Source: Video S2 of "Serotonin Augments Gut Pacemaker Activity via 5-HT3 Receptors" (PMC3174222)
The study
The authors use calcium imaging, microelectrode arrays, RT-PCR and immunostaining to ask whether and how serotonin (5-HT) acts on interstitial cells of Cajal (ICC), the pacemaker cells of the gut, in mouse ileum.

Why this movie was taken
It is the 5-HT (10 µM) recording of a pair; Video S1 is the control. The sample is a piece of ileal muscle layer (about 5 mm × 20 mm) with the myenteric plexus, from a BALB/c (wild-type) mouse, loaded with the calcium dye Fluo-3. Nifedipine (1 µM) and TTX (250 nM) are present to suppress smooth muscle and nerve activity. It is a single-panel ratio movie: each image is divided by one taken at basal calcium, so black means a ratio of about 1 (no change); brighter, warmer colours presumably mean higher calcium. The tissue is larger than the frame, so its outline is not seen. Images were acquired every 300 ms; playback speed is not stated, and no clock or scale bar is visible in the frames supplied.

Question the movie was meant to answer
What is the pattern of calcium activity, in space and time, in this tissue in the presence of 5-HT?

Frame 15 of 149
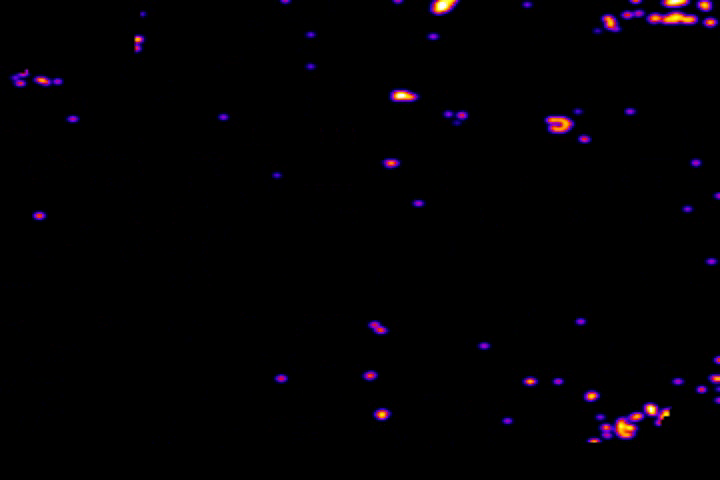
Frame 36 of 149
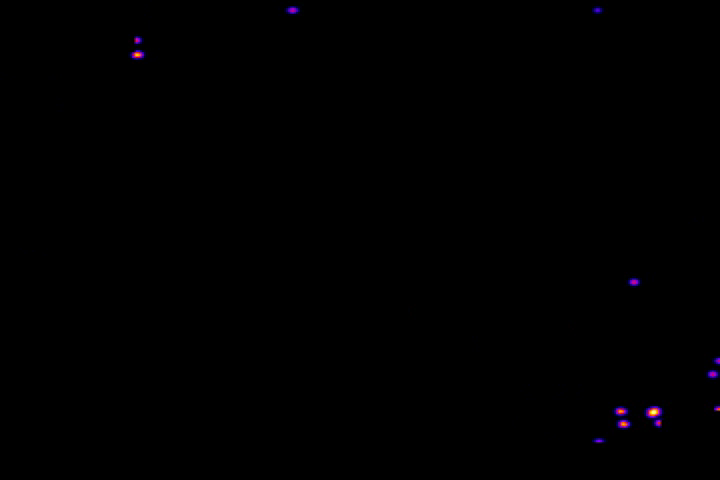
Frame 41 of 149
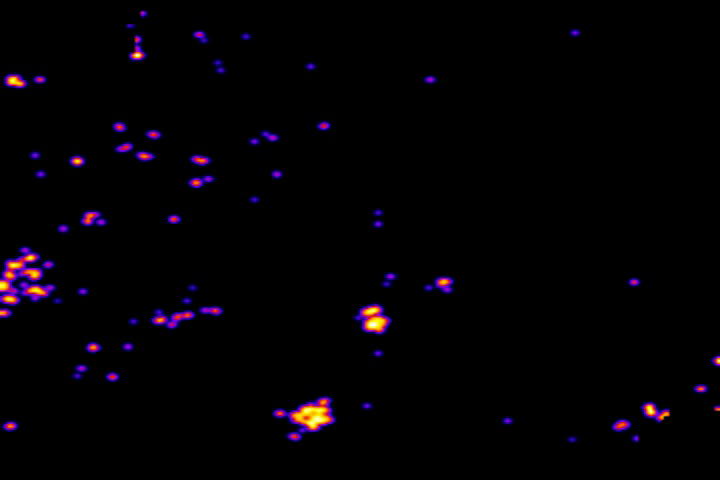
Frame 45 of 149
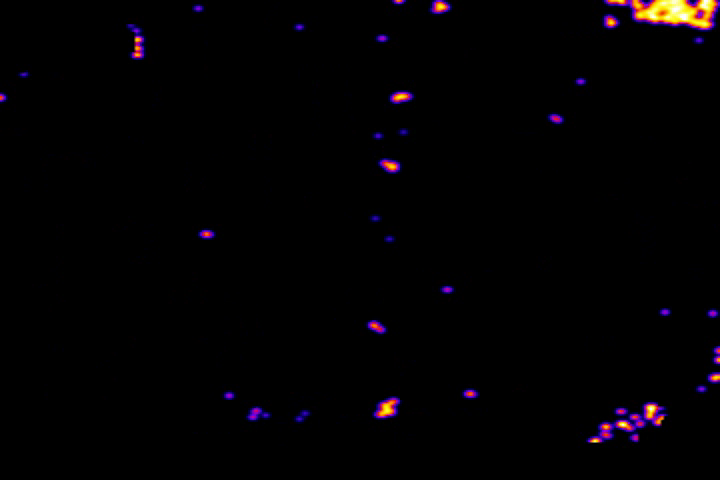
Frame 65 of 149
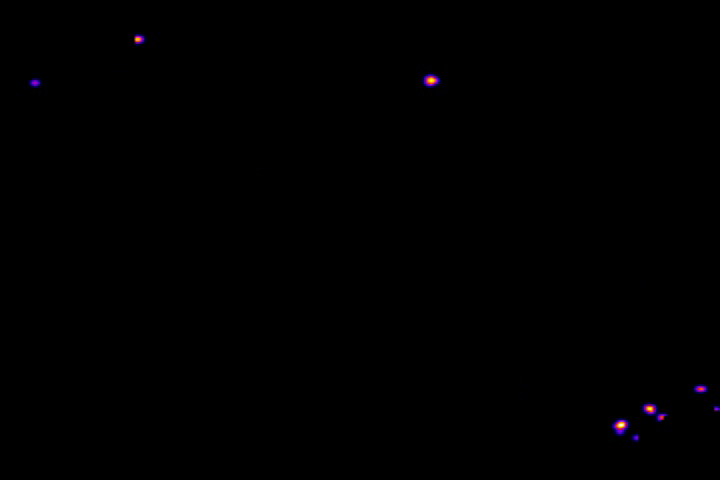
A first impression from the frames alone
The far corner behaves like a separate, delayed calcium domain in all five events. Seen: the corner is nearly silent while the middle peaks (frames 42, 76, 105, 138). It is then the main site still high as the middle collapses (45, 78, 110, 142). By the notes' timing, starting border to middle takes about 0.3 s, but middle to corner takes about 0.6 s. The lower right cluster, on the same far side, fills out earlier than the corner. One smooth front of constant speed moving away from the starting border does not easily explain this. Inference: slow conduction across weakly coupled tissue, a wave curving in from outside the field, or a fixed local delay in store release. From established knowledge, ICC networks can contain regions with different intrinsic activity that are entrained through coupling.

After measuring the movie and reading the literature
Gut calcium wave reaches far corner late
In all five calcium pulses the far upper-right corner of the imaged gut muscle lights up about half a second after the middle, but it never acts alone and other far spots are usually late too, so it looks like the end of a slow, uneven pacemaker wave and not a separate region.

The tests that would prove a separate domain, cutting the tissue or imaging it faster and wider, cannot be run here, and the only control calcium movie is uninformative because the corner stays dark. What follows concerns one tissue and five events.

The movie shows mouse ileal muscle, about 285 µm across, pulsing about every 6.3 s with serotonin present. The first reader noticed that the upper-right corner lights last. After removal of duplicated frames, the corner follows the middle by 0.42-0.58 s in 5 of 5 events, well above the roughly 0.08 s sampling error. It rises quickly, so the delay is not just slow threshold crossing. Fig. S1C shows the same sequence for event 1.

A separate domain should sometimes act alone, or be late where other far sites are not. The corner is silent between events and fires once with each of the 5 pulses at the middle's intervals. Other far sites lag too: top-middle and lower right in 5 of 5, 'ru' in 4 of 4, right edge in 4 of 5. The corner's left part leads its right part by centroid in 5 of 5, as for the main wave arriving.

Several measurements favour the first reader. The corner is later than top-middle in 4 of 5 events and than 'ru' in 3 of 4. A plane wave leaves it 0.21-0.27 s late in 5 of 5 events, and a corner step improves that model in 5 of 5. Timing also jumps sharply between two nearby right-hand sites. So one straight, constant-speed front is not enough. But a smoothly curved timing surface does better than plane plus corner step in 5 of 5, and then needs a corner step in only 1 of 5. Such a surface can absorb a real step at a field corner, so a weak link is not excluded. I favour a single uneven wave at about 75%, by inference; what makes it uneven is untested.

Slow propagation of this size is known. PMC3790767, with the same tissue and blockers, reports several seconds per millimetre and slower, weaker propagation in 5 of 8 preparations; here it is about 2.3 s per mm. The source paper describes propagation and its Fig. S3 plots a late upper-right corner in a microelectrode recording. Both microelectrode movies opened, control and serotonin, contain late areas, an analogue and not a repeat. Figs 1, 2, 5, 6 and S2 add no timing map. New here is only fine-scale calcium timing in one field.

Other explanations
1. A separate, weakly coupled domain entrained by the middle, about 10%. For: corner excess over a plane in 5 of 5. Against: no solo, missed or extra event in 5 of 5; smooth curvature fits better in 5 of 5. The decisive tests (cut between middle and corner; faster, wider imaging) cannot be run on this file.
2. A broader late zone (corner plus top-middle and 'ru'): one shared step beats the quadratic by BIC in 2 of 5 events (1 and 3) and loses in 3 of 5. About 10%; this is a coarser form of unevenness.
3. Uniform constant-speed wave: region fits allow it (1.0-1.2 SD), fine-bin fits reject it in 5 of 5. Unlikely, under 5%.
4. Second front from outside: entry from the right disfavoured by left-before-right order (centroid 5 of 5); rows are nearly simultaneous (0.49, 0.46, 0.45 s), so entry from the top is unresolved. Under 5%.
5. Display threshold or slow rise: half-widths are similar (corner 0.51-0.68 s, middle 0.44-0.60 s). Cannot explain 0.48 s; could affect the 0.1-0.2 s excess because raw fluorescence is absent.
6. Spliced or duplicated frames: removed; Fig. S1C agrees. Rejected.

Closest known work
Nearest: PMC3790767 (opened in passages), microelectrode study of mouse ileum over about 1 mm² with nifedipine and TTX. It states a delay of several seconds per millimetre in the ICC network, and that the drugs reduced propagation velocity and coupling in 5 of 8 preparations (phase shift at one channel 0.23±0.16 to 0.59±0.49 s). Same: slow propagation of this size (here 0.71 s over 0.30 mm, about 2.3 s/mm). Differs: electrical, coarser, no 5-HT corner. Left as new: only the calcium timing at tens of µm in this one field, and the 0.1-0.25 s excess over a plane wave.
PMC4740389 (opened): model and mouse intestine maps with local decoupling, phase lags and dropped waves. Same: idea of weak links. Differs: whole-intestine scale; no dropped wave here (0 of 5).
PMC7806270 (opened): propagating calcium waves in mouse colonic submucosal ICC. Differs: organ, layer, indicator.
PMC3174222 (source; opened): plots it in Fig. S1C without comment.

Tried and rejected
Fine-bin plane fits explain little variance (R2 0.17-0.29 with the corner left out; 0.34-0.56 with it included). Palette inversion with a guessed 'fire' table fits poorly (median colour distance about 14), so absolute ratios are not used; plain brightness gives the same order for the events displayed. Control delays: regions near the middle almost synchronous, corner dark, so no control for the lag. Rising lag across events (0.42 to 0.58, then 0.47 s): too few events. The late top-middle/'ru' bins dwindle to 3 in events 4 and 5, so the shared-zone test is weak there. Eight literature searches; a check gave the nearest paper; no direct calcium timing match for mouse small intestine was found, which does not show that none exists.

